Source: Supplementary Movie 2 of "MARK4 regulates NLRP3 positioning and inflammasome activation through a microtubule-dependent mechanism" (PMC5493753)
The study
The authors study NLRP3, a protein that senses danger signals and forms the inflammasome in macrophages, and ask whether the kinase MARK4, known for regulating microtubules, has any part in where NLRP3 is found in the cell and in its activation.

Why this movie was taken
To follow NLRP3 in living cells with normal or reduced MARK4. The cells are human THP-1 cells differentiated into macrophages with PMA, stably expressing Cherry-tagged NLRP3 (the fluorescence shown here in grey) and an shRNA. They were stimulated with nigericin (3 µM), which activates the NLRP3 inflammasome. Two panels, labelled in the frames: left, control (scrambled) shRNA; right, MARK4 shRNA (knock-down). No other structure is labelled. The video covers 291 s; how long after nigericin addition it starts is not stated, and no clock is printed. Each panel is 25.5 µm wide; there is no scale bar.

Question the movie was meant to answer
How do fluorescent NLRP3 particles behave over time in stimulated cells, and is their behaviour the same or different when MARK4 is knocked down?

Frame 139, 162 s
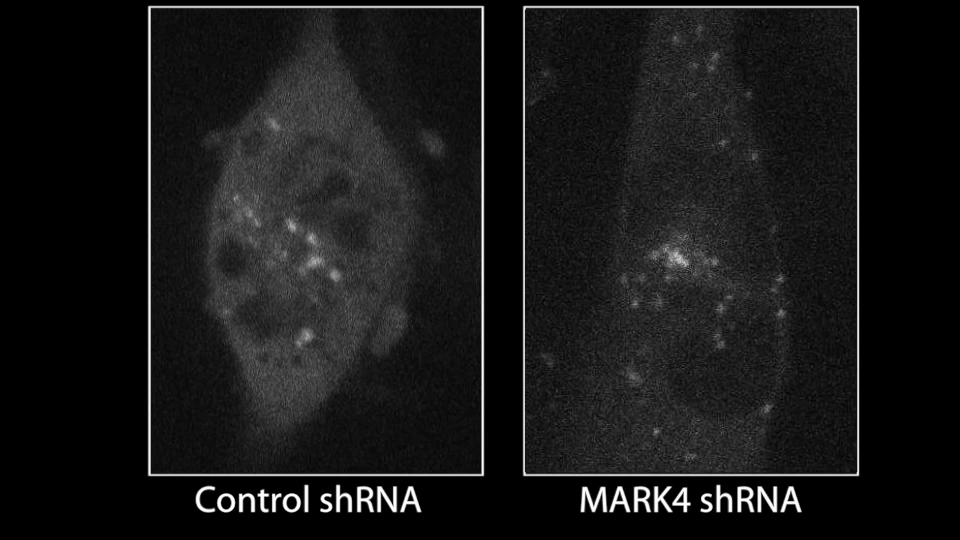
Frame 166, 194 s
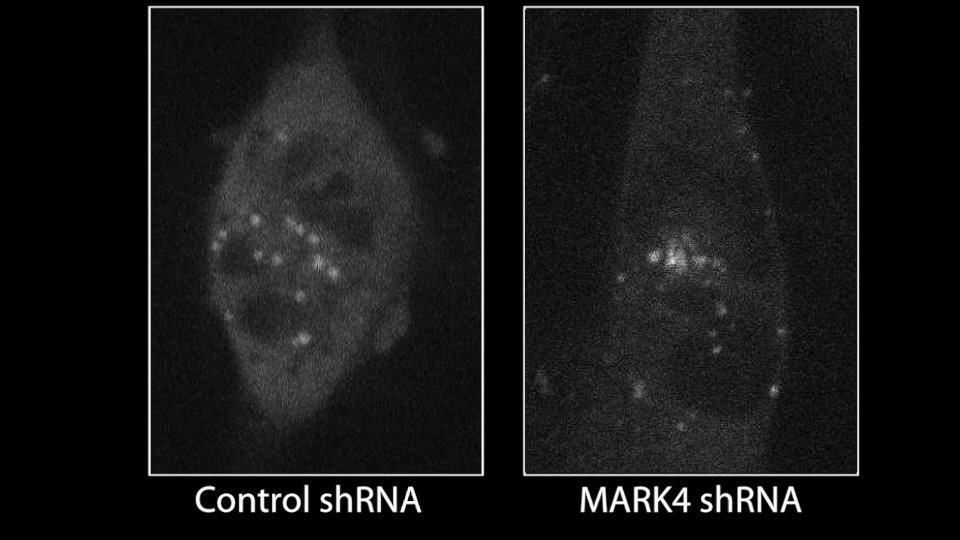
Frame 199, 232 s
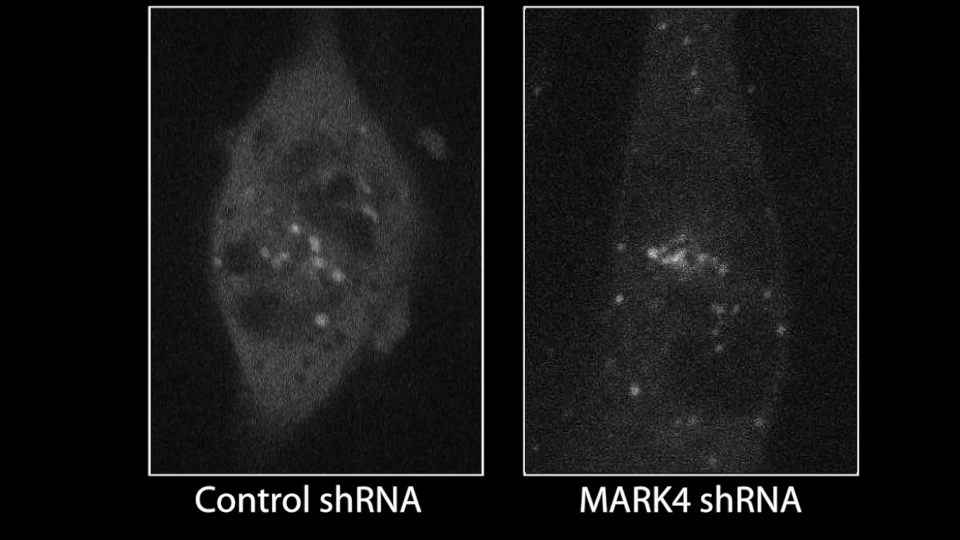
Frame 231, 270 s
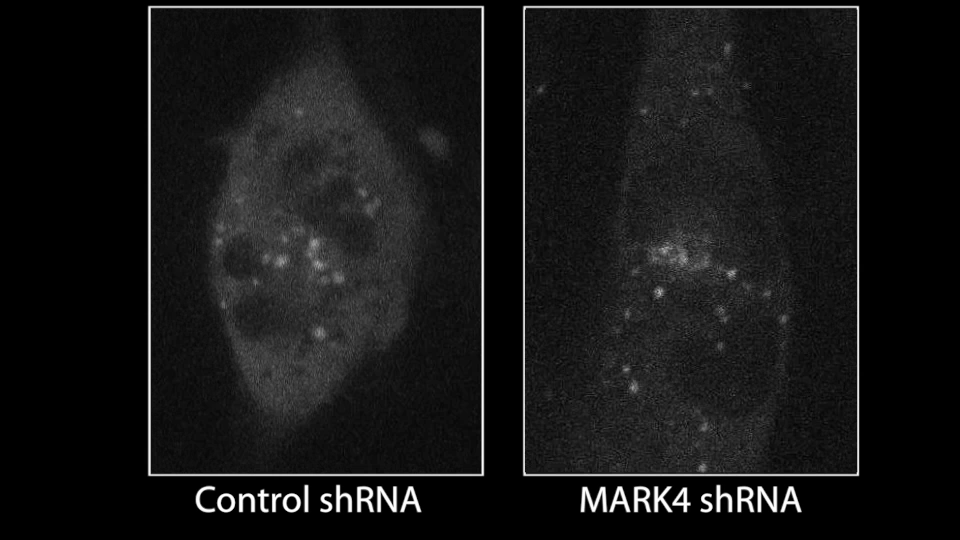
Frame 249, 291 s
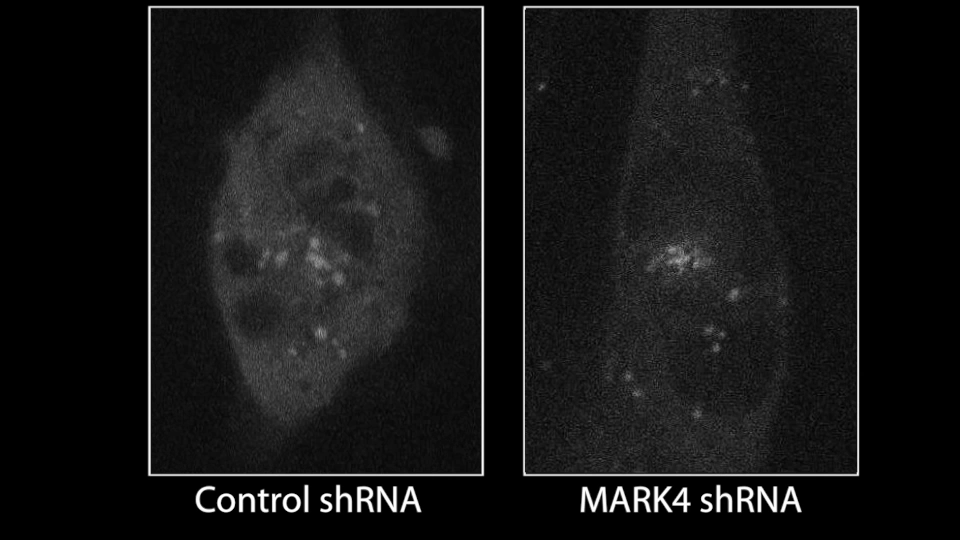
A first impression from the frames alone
Control NLRP3 may begin a slow central gathering in the last 70 s, which the notes' 'no net gathering' could have missed. Seen: at 216-224 s the row is a spread line of four main beads about 4-5 µm long, and several spots remain above the left vacuole-like compartment. From about 232 s the bead at the upper end fades where it sits and is almost gone by 282-291 s. The middle beads draw into a tight group by 265-291 s. A pair beside the row, present from about 190 s, persists and looks brighter, while the margin group above the compartment is nearly empty by 282-291 s. The knock-down cluster over the same time is loose (265-273 s) and dim. Inference: this could be the earliest stage of net inward collection, through local merging and exchange rather than long runs, and it may be weaker with less MARK4. Other explanations are focus change, bleaching of small spots, and random fluctuation, since earlier reshuffling reversed. There is one cell per condition.

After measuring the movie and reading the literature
Late central gathering of NLRP3 not shown
In the last 70 seconds, in the one control cell filmed, some bright NLRP3 beads fade and others brighten where they sit, but most measures of how much particle signal lies near the centre do not change, so the movie does not show an inward collection starting.

When macrophages are stimulated with nigericin, NLRP3 is thought to travel along microtubules to the MTOC and form one speck. The first reader asked whether the control cell begins this in its last 70 s. Three decisive tests cannot be run on this file: neighbouring planes, an MTOC marker, and more cells. There is one cell per condition. I removed repeated images, registered the cell and normalised to cytosol.

The local events are real. The bead at the upper end of the row fades where it sits, from 42.5 to 6.3; a pair beside the row, absent before about 190 s, brightens and stays; the margin above the left compartment empties, as it had briefly done before.

An inward collection is not supported. The three retained beads keep their spacing, apart from a reversed dip at 255 s. The row shortens mainly by losing its end bead. Row plus pair falls from 187 to 162, and a group appears 6.3 µm away on the right. The share of spot intensity within 4 µm stays at 0.61-0.64 after 150 s, and mean radius changes by -0.07 µm (CI -0.34 to 0.21). Among 173 possible centres, the steepest falls in mean radius lie near the lower end of the cell, not the row.

Two measures go the other way. Intensity within 2.5 µm rises, but not when centred on the row. The share of spot number near the centre rises in 17 of 18 settings; this mostly undoes a dip at 216-265 s, and the knock-down cell shows it in 18 of 18. It is thus no sign of a MARK4 effect.

The method sees gathering in Movie 4, where the NLRP3 share within 6 µm of the MTOC climbs from 0.31 to 0.49, though not within 2 µm. A synthetic 10% contraction falls just outside the interval; a smaller one would be missed. Movie 1 gives a mixed result.

The knock-down cluster dims by about 35% while outer spots do not, but with one cell, and similar changes earlier, nothing follows about MARK4.

The best explanation is local turnover or exchange, with beads entering and leaving the plane; the cause is inferred. The fading bead loses peak and wide-aperture signal equally while its neighbour gains, so hand-over is possible.

The paper uses this movie for motility and shows gathering in other cells. The nearest other study follows THP-1 specks over tens of minutes, so 70 s is short.

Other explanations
1. Start of true collection, about 10%. For: row RMS shortens, the 2.5 µm intensity share and the spot-number share rise, the pair brightens. Against: constant spacing, falling row+pair signal, right-hand group appearing, flat intensity share and mean radius, spot-number rise equally in knock-down.
2. The upper bead leaves the focal plane (may be part of the best explanation), about 40% as the cause of its fading. For: it fades in place. Against mild blur: peak (1.795 to 0.883) and wide-aperture signal (250 to 126) both halve, so the light is not merely spread. Against whole-cell defocus: b2 and the lower bead do not fade and spot contrast is steady. Leaving the plane completely is untested.
3. Hand-over of the upper bead to b2, about 25%. For: b2 doubles in shape at 229 and 244 s, and its wide-aperture signal rises 210 to 298 as the upper bead's falls 250 to 126; a bead made the same passage at about 90-125 s. Against: no continuous track; the apertures overlap slightly; b2 in a small region ends at 38, below its 53 maximum.
4. Bleaching as main cause, under 5%: neighbours normalised to cytosol hold up, although b4 loses some signal, 1.82 to 1.53.
5. A MARK4-dependent difference, under 10%. For: knock-down cluster dims while outer spots do not. Against: its last-75 s intensity change ranks 25th-55th of 73, its spot-number share rises as in control, and there is 1 cell per condition.

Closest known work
Nearest outside paper: PMC13226650 (passages opened). Same: living THP-1 cells, fluorescent NLRP3, nigericin, particles followed to specks at or away from the MTOC; small ASC-positive puncta are described as merging into a central speck. Differs: mNeonGreen tag, LPS priming, images every 3 min with panels at 16, 26 and 48 or 54 min, and wild-type versus exon-3-deleted NLRP3 rather than MARK4.
PMC5493753 (source, passages opened): same cells; reports bidirectional runs in this movie and MTOC gathering in others.
PMC9402428 (passages opened; abstract): NLRP3 forms multiple puncta on dispersed trans-Golgi network; a possible identity of the beads, untested here.
PMC9810532, PMC10850954, PMC8907152 (openings only): background.
What is left as new: nothing established. In-place fading and brightening of beads in one cell is the only remainder.

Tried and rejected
- Rise of the 2.5 µm intensity fraction as proof: depends on centre and threshold.
- Rise of the spot-number share as proof: mostly recovery from a dip and present in knock-down too.
- Row RMS shortening as convergence: nearly gone without the end bead.
- Synthetic contraction scored by the 4 µm fraction: insensitive.
- Gaussian widths as a focus test: unstable fits; replaced by peak versus wide aperture.
- Earlier rise of the control central share (0.483 at 60-90 s to 0.655 at 90-120 s): mostly loss of outer spots (272 to 210, 187, 161) with a temporary inside rise (271 to 318, 285, 274). Raw intensity fraction, without a threshold, is flat at 0.176-0.184, but cytosol dominates it.
- Movie 1 as a repeat: mixed, spot total halves within 105 s and the centroid falls on one bright spot near the nucleus.

